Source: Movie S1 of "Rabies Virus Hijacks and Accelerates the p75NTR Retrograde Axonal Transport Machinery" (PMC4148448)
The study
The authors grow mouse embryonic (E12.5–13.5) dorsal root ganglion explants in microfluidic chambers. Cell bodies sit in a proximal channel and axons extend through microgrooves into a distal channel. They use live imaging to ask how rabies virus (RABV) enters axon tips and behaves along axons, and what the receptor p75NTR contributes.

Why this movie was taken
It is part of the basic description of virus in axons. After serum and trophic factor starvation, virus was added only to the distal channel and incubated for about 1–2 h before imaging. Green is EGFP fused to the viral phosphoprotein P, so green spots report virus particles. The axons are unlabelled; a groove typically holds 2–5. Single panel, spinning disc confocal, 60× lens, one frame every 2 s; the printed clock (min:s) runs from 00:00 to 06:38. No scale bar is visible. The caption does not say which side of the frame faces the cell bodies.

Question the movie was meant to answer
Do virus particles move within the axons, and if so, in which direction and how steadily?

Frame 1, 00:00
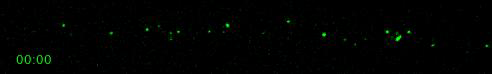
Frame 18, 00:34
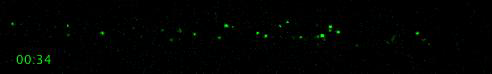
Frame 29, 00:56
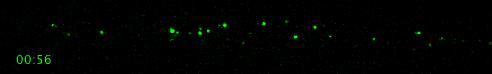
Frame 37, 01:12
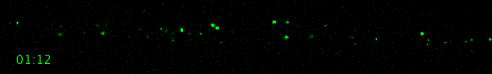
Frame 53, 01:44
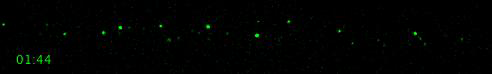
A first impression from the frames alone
A carrier held for more than two and a half minutes is released, shifts a short way and appears to park again. Seen: a modest EGFP-P spot keeps nearly the same place from 00:00 to about 02:46. It is clearly displaced downstream by 03:00-03:12, and a similar spot then holds a new place until about 04:20. By 04:32 it sits slightly further downstream again. The first shift is roughly a twenty-seventh of the visible length and the second about half that. Known: a particle stuck to glass or outside an axon would not usually resume directed travel. Inference: this was probably an intracellular carrier tethered for minutes, then moved between anchoring points. Identity after each shift is not certain because other carriers pass here. The notes report restarts after tens of seconds, not after a hold this long.

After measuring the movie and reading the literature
A parked rabies particle moves off again
One glowing rabies virus particle in a nerve fibre stays almost still for nearly three minutes, hops a few micrometres towards the cell body, and a particle in the same track then shuffles back and forth; the paper itself plots the hold and films a similar case.

What cannot be tested comes first: nothing in S1 marks the axon, endosome, motors or p75NTR, so why this particle stopped and started is unknown. What follows concerns one spot.

The observation is real. In the upper lateral lane a modest EGFP-P spot sits near x 287 until frame 90 (02:58), then moves left, which Fig 2A marks as retrograde. The move is caught in steps, x 285, 281, 273 in frames 90-92, with no gap and nothing else in the lane. A spot rests near 269, creeps back to 272-273, and in frames 130-138 moves to 258.

The first reader needs three corrections. The hold includes a 6 px excursion and return in frames 8-12. The second shift is about as long as the first. And the spot does not simply park: later it goes back to 273-274 and returns to 259.

Measurements against a single particle: brightness halves at the first shift and rises at the second, where another carrier meets it at frames 128-131. Compression clips dim spots at block edges, so brightness cannot decide. I trust the first link and leave the second open. Drift does not explain the shift.

Such holds are common here. Of 18 segments held at least a minute and ending mid-movie, 11 are followed by a new stop nearby, against 4.8 expected at random times; 7 are not. Some successors may be other carriers. In 2 of 5 other movies one particle does the same: the arrowed one in S9 and one in S6.

The best account is ordinary stop-and-go transport of a slow carrier. Passing virus carriers show no overall effect (7 passes, p = 0.37), although two coincide with small moves. Arrival of p75NTR could be the trigger, as in S9. A tempting idea, shared stopping stations, gave 3 of 10 other stops at its sites (p = 0.04), but stops everywhere cluster at video block edges, so I discount it.

The paper already holds most of this. Fig 2C is a kymograph of this movie to about frame 100, with the parked spot as a line ending near frame 90. Movie S9's caption describes stationary, moving, paused again. The text does not discuss minute-long holds, and its 10 s mean pause excludes slow, short tracks. A CAV-2 adenovirus carrier resuming after a long pause is also in print. Interest is low.

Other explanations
1. Replacement by another carrier. First shift about 7%: position is continuous, but halved intensity counts for replacement. Second shift about 30-40%: it coincides with a crossing carrier.
2. Stage or axon drift: under 3%.
3. A passing virus carrier knocks the parked one loose: about 5%. Mean displacement at 7 passes 3.1 px against 2.7 px at shifted times, p = 0.37; 2 of 7 passes (frames 97, 130) do coincide with retrograde displacement of 4-8 px. The measure registers known steps at -12.4, -13.7, +6.6, -11.4 px. No visible carrier passes at the frame 90 release.
4. An unlabelled p75NTR carrier triggers release, as filmed in S9: compatible, untestable here, about 25% as the trigger within the best explanation.
5. Particle on the axon surface or glass: about 5%. Directed and reversing movement argues against glass; surface attachment is not strictly excluded.

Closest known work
PMC4148448 (source, opened): Fig 2C plots this hold; Movie S9 shows stationary-move-pause with p75NTR arriving. Left over: the text does not discuss minute-long holds, and this particle's positions after about frame 100 are not plotted.
PMC2677547 (opened, passages): canine adenovirus CAV-2 in motor neuron axons, bidirectional, a carrier 'resuming bidirectional transport after a long pause' in a kymograph legend. Different virus and neuron; that legend concerns a Rab7 mutant.
PMC9008462 (opened, passages): BDNF quantum dots in DRG axons show back-and-forth, paused-active and stationary-vibrating classes. Different cargo.
PMC6070286 (opened, passages): RABV P-mCherry, 15 s movies with stalls; too short for such holds.
PMC4735336 (opened, passages): NGF and proNGF stop-and-go, variable pauses, DRG axons.
Nothing of kind is left as new; only this one hold's length and later path.

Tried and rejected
Drift. Release by passing virus carriers (7 passes, p = 0.37). Intensity as identity test (block clipping). Shared stations (3 of 10, p = 0.04, but confounded with block edges).

